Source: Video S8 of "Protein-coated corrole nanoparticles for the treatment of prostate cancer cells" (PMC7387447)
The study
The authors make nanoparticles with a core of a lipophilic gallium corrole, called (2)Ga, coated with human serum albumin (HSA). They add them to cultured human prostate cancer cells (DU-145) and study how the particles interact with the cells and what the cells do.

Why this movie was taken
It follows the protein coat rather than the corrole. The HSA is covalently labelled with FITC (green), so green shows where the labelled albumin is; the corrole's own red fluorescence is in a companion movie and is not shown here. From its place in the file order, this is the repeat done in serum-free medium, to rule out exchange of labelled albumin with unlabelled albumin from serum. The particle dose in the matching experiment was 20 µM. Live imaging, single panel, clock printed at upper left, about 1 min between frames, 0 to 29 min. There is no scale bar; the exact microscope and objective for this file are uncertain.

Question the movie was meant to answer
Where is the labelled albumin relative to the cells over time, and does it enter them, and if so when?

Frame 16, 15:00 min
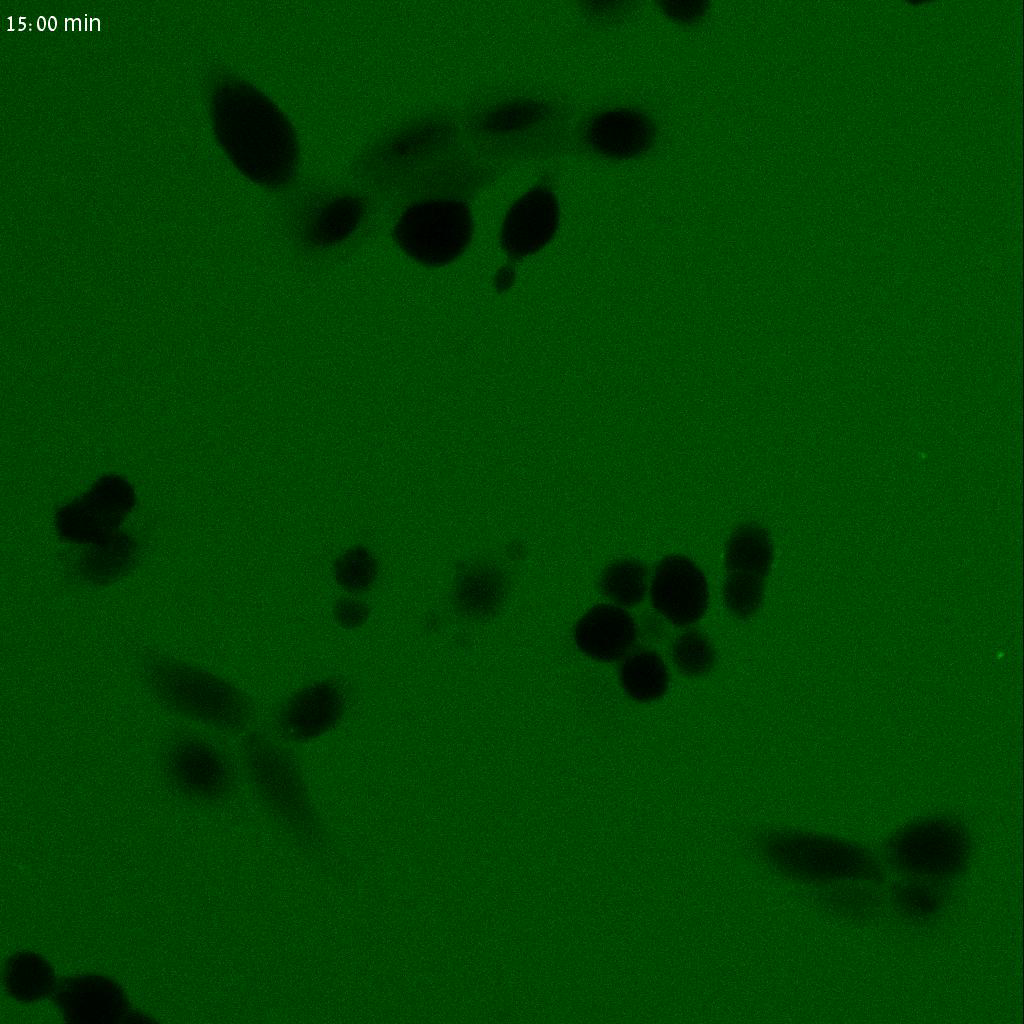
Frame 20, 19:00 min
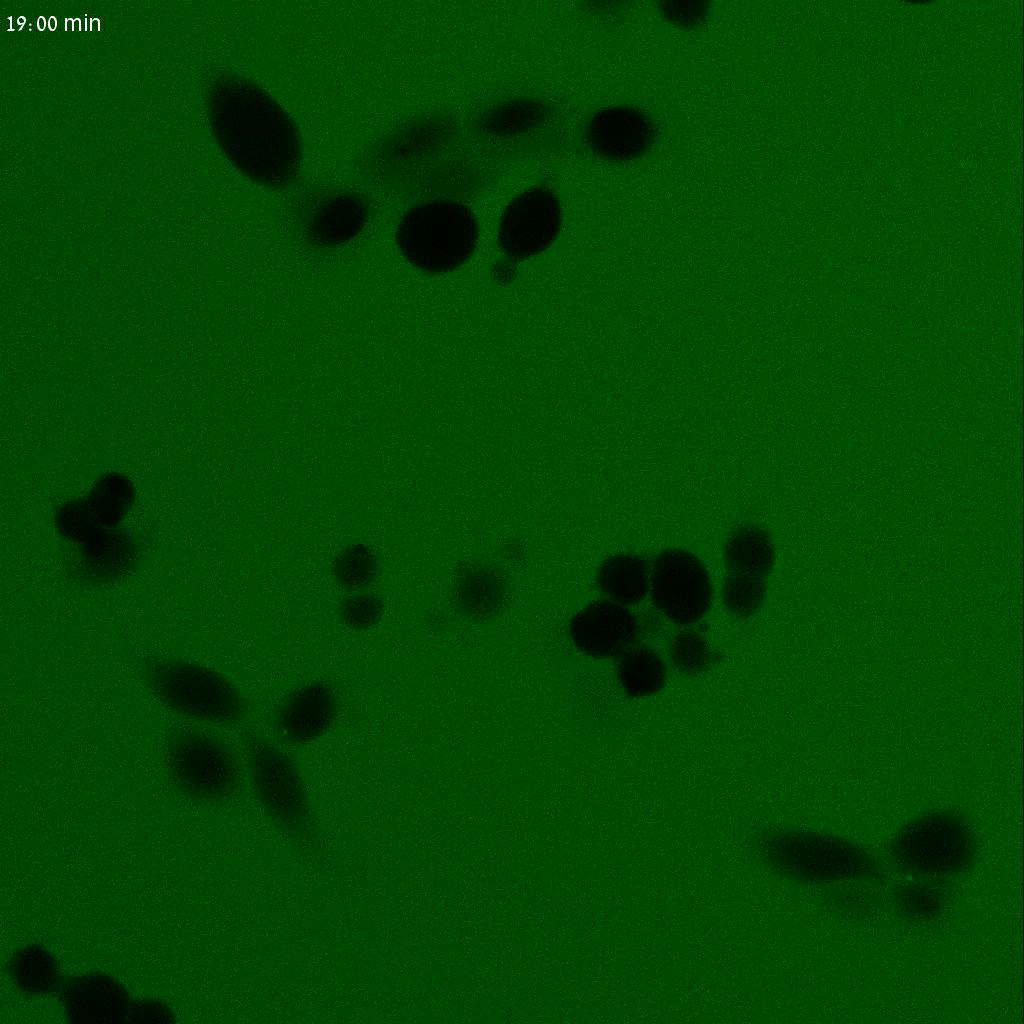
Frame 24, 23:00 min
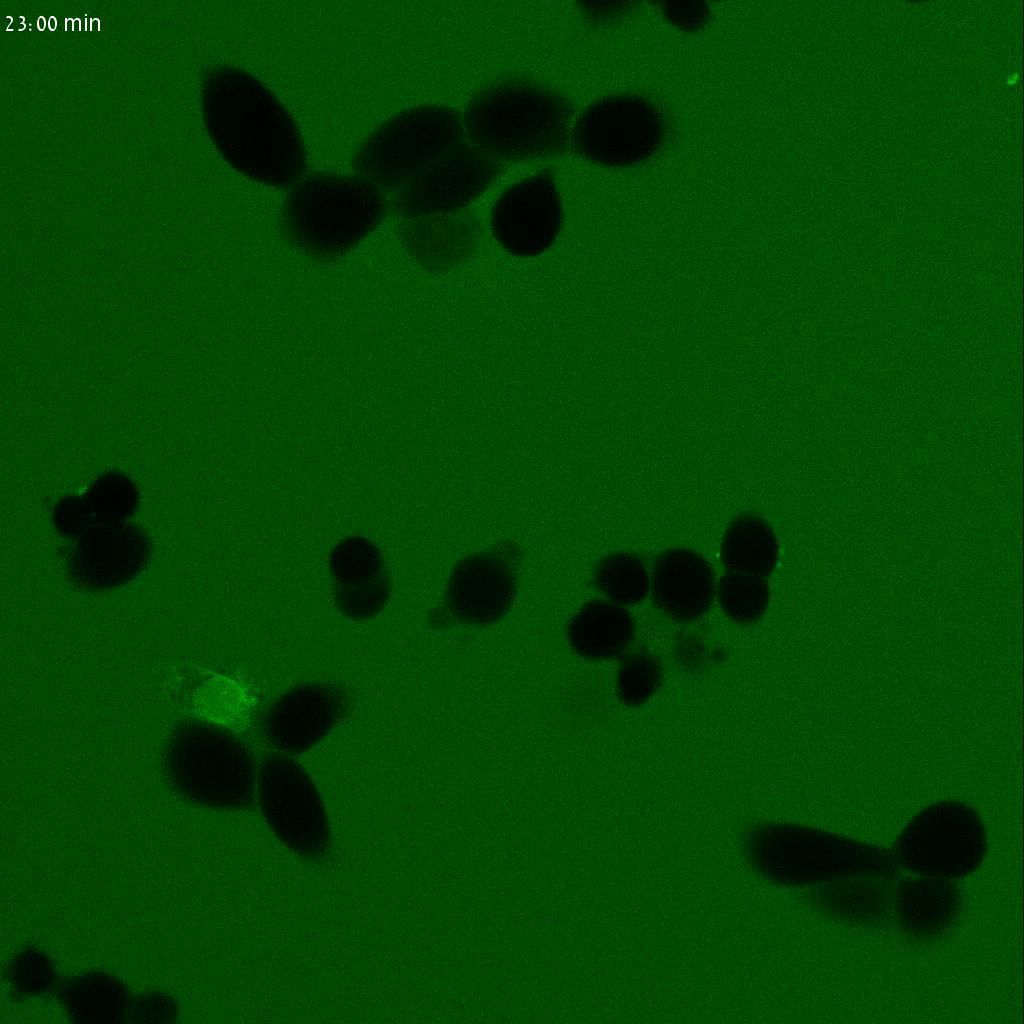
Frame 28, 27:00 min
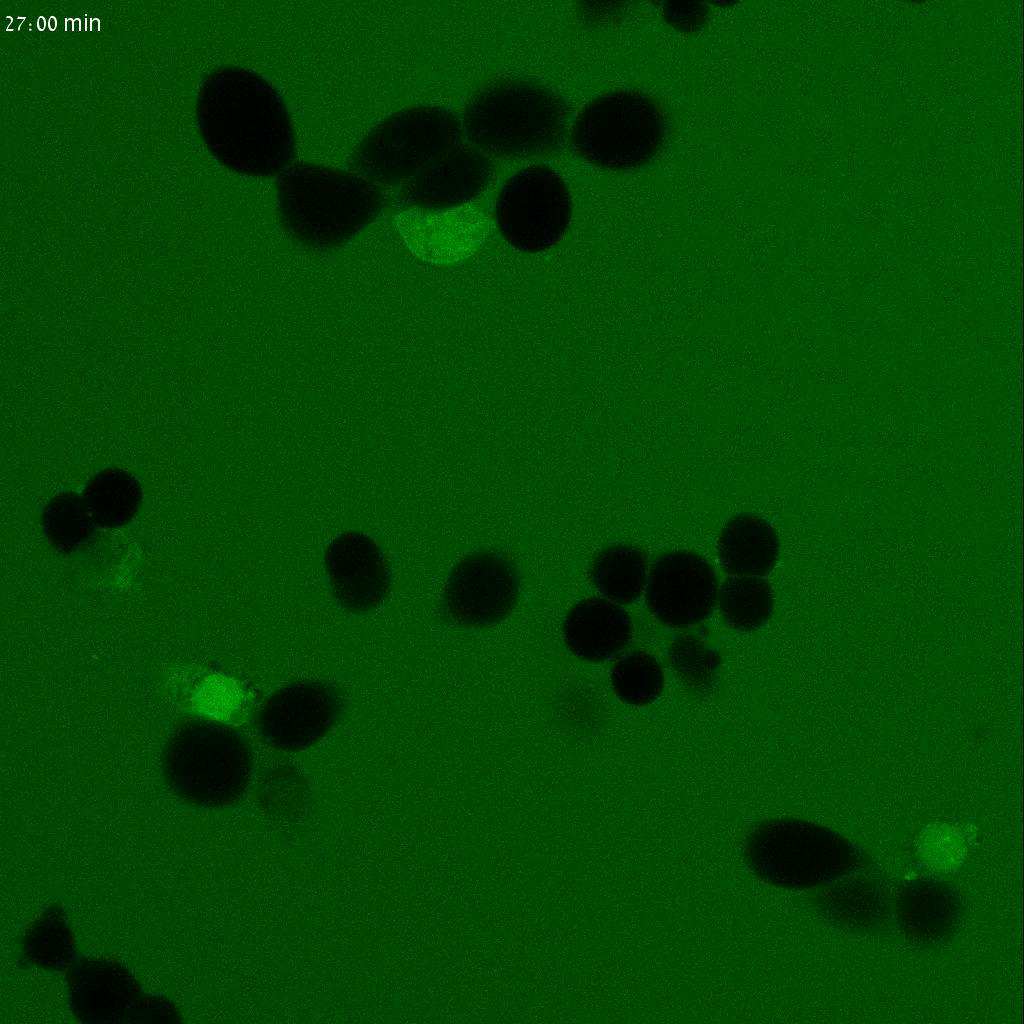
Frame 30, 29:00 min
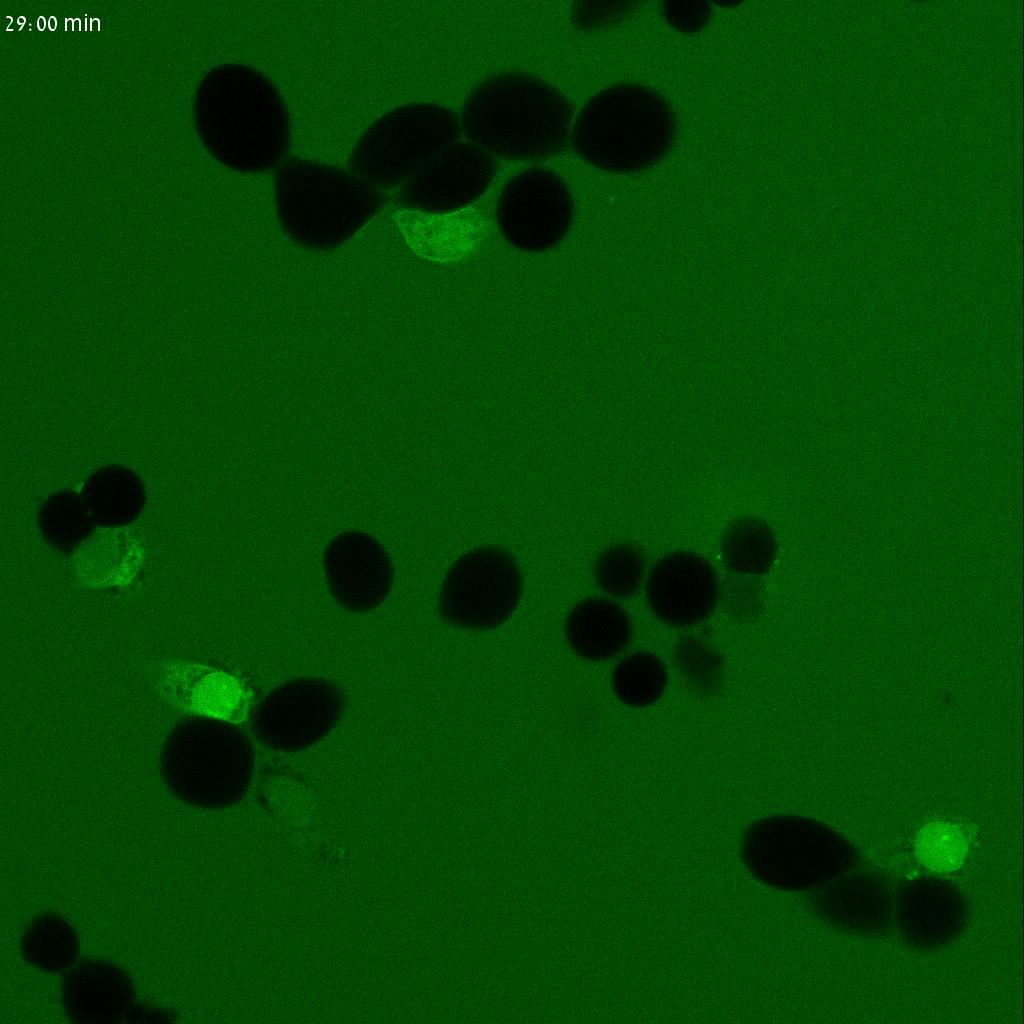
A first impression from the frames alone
Leaky cells concentrate albumin above the medium, with patterns that differ between cells. Frames: the first and lower-right leakers develop a bright round, probably nuclear region, the left-trio leaker is brightest beside it, and the tallest upper cell shows a mesh with a bright outer edge and no single bright nucleus. The rise continues after the medium level is reached, so simple equilibration is not enough. Inference: binding of albumin or HSA-corrole particles to exposed proteins or chromatin, or dequenching of FITC released from particles. The differing patterns may be successive stages or different injuries.

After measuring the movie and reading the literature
Dying cells gather more albumin label than medium
In five of six cells measured as they lost their outer barrier, the green albumin label rose above the level of the surrounding fluid within the movie, and in two of them the excess was clearly greatest in the probable nucleus; why it builds up was not tested.

Missing first: there is no corrole-free albumin, dextran, DNA-stain, FRAP or lifetime control, so the cause of the build-up is untested.

Cells start as dark holes in green medium. Of six measured as they filled, five passed the medium by the last frame: nuclear discs at 2.45, 2.21, 1.86, 1.30 and 1.14 times the medium. The sixth began in frame 30 and was at 0.68. Three of three intact nuclei stayed at 0.08-0.18. Medium brightness was flat and the leakers were unsaturated. The two weakest values fall below the brightest medium patch (1.31; SD 0.024), so the case rests mainly on three cells.

Against the corrole movie of the same field, the bright disc fills the dark hole inside the corrole ring in the first and lower-right cells: 2.45 against 1.41 in cytoplasm, and 2.21 against 1.20. That is clear nuclear preference in two of five. It is slight in the late cell, uncertain in the upper cell and absent in the trio cell (1.30 against 1.34). The upper cell is bright throughout, with green and red positively correlated (+0.55).

Does corrole come in too? Nuclear red stepped up near filling in four of five leakers, which goes against clean separation. Two of three intact nuclei also rose over those frames, so focus may be responsible. Afterwards red was flat or falling in three leakers while green climbed. Separation is suggested, not shown.

A second movie, in serum, repeats the overshoot: bright spots 0 to 56, dark cells from a peak of 112 to 55; 43 of 52 traced spots were dark before and 9 were not. It cannot show nuclei.

The best account is that label entering dead cells is held by exposed cell material, including nuclear material in at least two. A free label cannot exceed the medium in a leaking cell, which favours binding; dequenching of FITC and small labelled contaminants remain open. Differing patterns may be stages, optical sections or different injuries; five cells cannot settle it.

The paper reports that green 'appeared after 15 min' and that serum-free results were virtually identical. Figure 6b shows sparse green cells. I found no mention of overshoot, nuclear position or barrier loss as the entry route, though necrosis is reported. Nearest in print, medium albumin becomes enriched in necrotic monocytes, by bulk assays over hours. What is left as new is live overshoot in five of six measured prostate cancer cells, with nuclear preference in two. It matters because late green here accompanies cell death and should not be read as delivery. Phototoxicity from 405 nm imaging may contribute.

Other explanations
1. Dequenching of FITC released from particles: 35-40% as a contributor, about 15% as the whole cause. Unbound dequenched label should leak out again, but lifetime was not measured. Corrole quenching FITC in the cytoplasm could also create the nuclear contrast.
2. Free FITC or small labelled fragments binding cell material: about 25%. Fits early nuclear entry in the first leaker; purity untested.
3. Corrole-albumin particles entering the nucleus: about 10%. Size argues against; the red step at filling in 4 of 5 leakers argues for; similar rises in 2 of 3 intact nuclei weaken it.
4. Corrole bleed-through: <3%. Red-bright intact cells are green-black.
5. Gain, saturation or focus artefact as the whole effect: <3%. Focus does perturb single steps.
6. pH effect on FITC: <5% (inference).
7. Endocytosis: <3%; intact neighbours are black.
8. Different injuries rather than stages for the patterns: about 45%; the upper cell is the best candidate.
Cause of injury untested: corrole toxicity in the dark and 405 nm imaging each minute cannot be separated.

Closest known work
Nearest: PMC3608663 (opened). Albumin from culture medium becomes enriched in necrotic monocytes, HSP60 a partner; reported absent in four other necrotic lines. Same: medium albumin gathers in necrotic cells. Left as new: live, minute-by-minute overshoot in 5 of 6 measured DU-145 cells, with clear nuclear preference in 2.
PMC4770755 (opened): carboxylated cyanines bind cytoplasmic proteins of dead cells and can be carried in on albumin; nucleus not labelled.
PMC6393519 (opened): digitonin lets 70 kDa dextran into cytoplasm but not nuclei of fish cells; a contrast, other cells and treatment.
PMC6468315 (opened): Ir1-HSA in living cells; metal enters the nucleus, HSA stays at the nuclear membrane.
PMC6381154 (opened passages): earlier corrole/protein particles; no labelled-albumin movie in the passages read.
PMC10657445 (opened): NINJ1 lysis; searched terms gave nothing on albumin.
PMC3087723 (not opened, abstract opening only): vitronectin binds late apoptotic and necrotic cells.

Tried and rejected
Simple equilibration (5 of 6 pass the medium). Saturation, gain and drift. Bleed-through. First Video 11 count was contaminated by the illumination gradient (68 false positives at frame 1) and replaced by change against frames 1-5. Withdrawn from my earlier draft: that nuclear red shows no rise (it steps up in 4 of 5 leakers), that nuclear excess is general (clear in 2 of 5), and that both barriers fail almost together. Literature searches gave no direct match; title and abstract search only, so weak evidence.

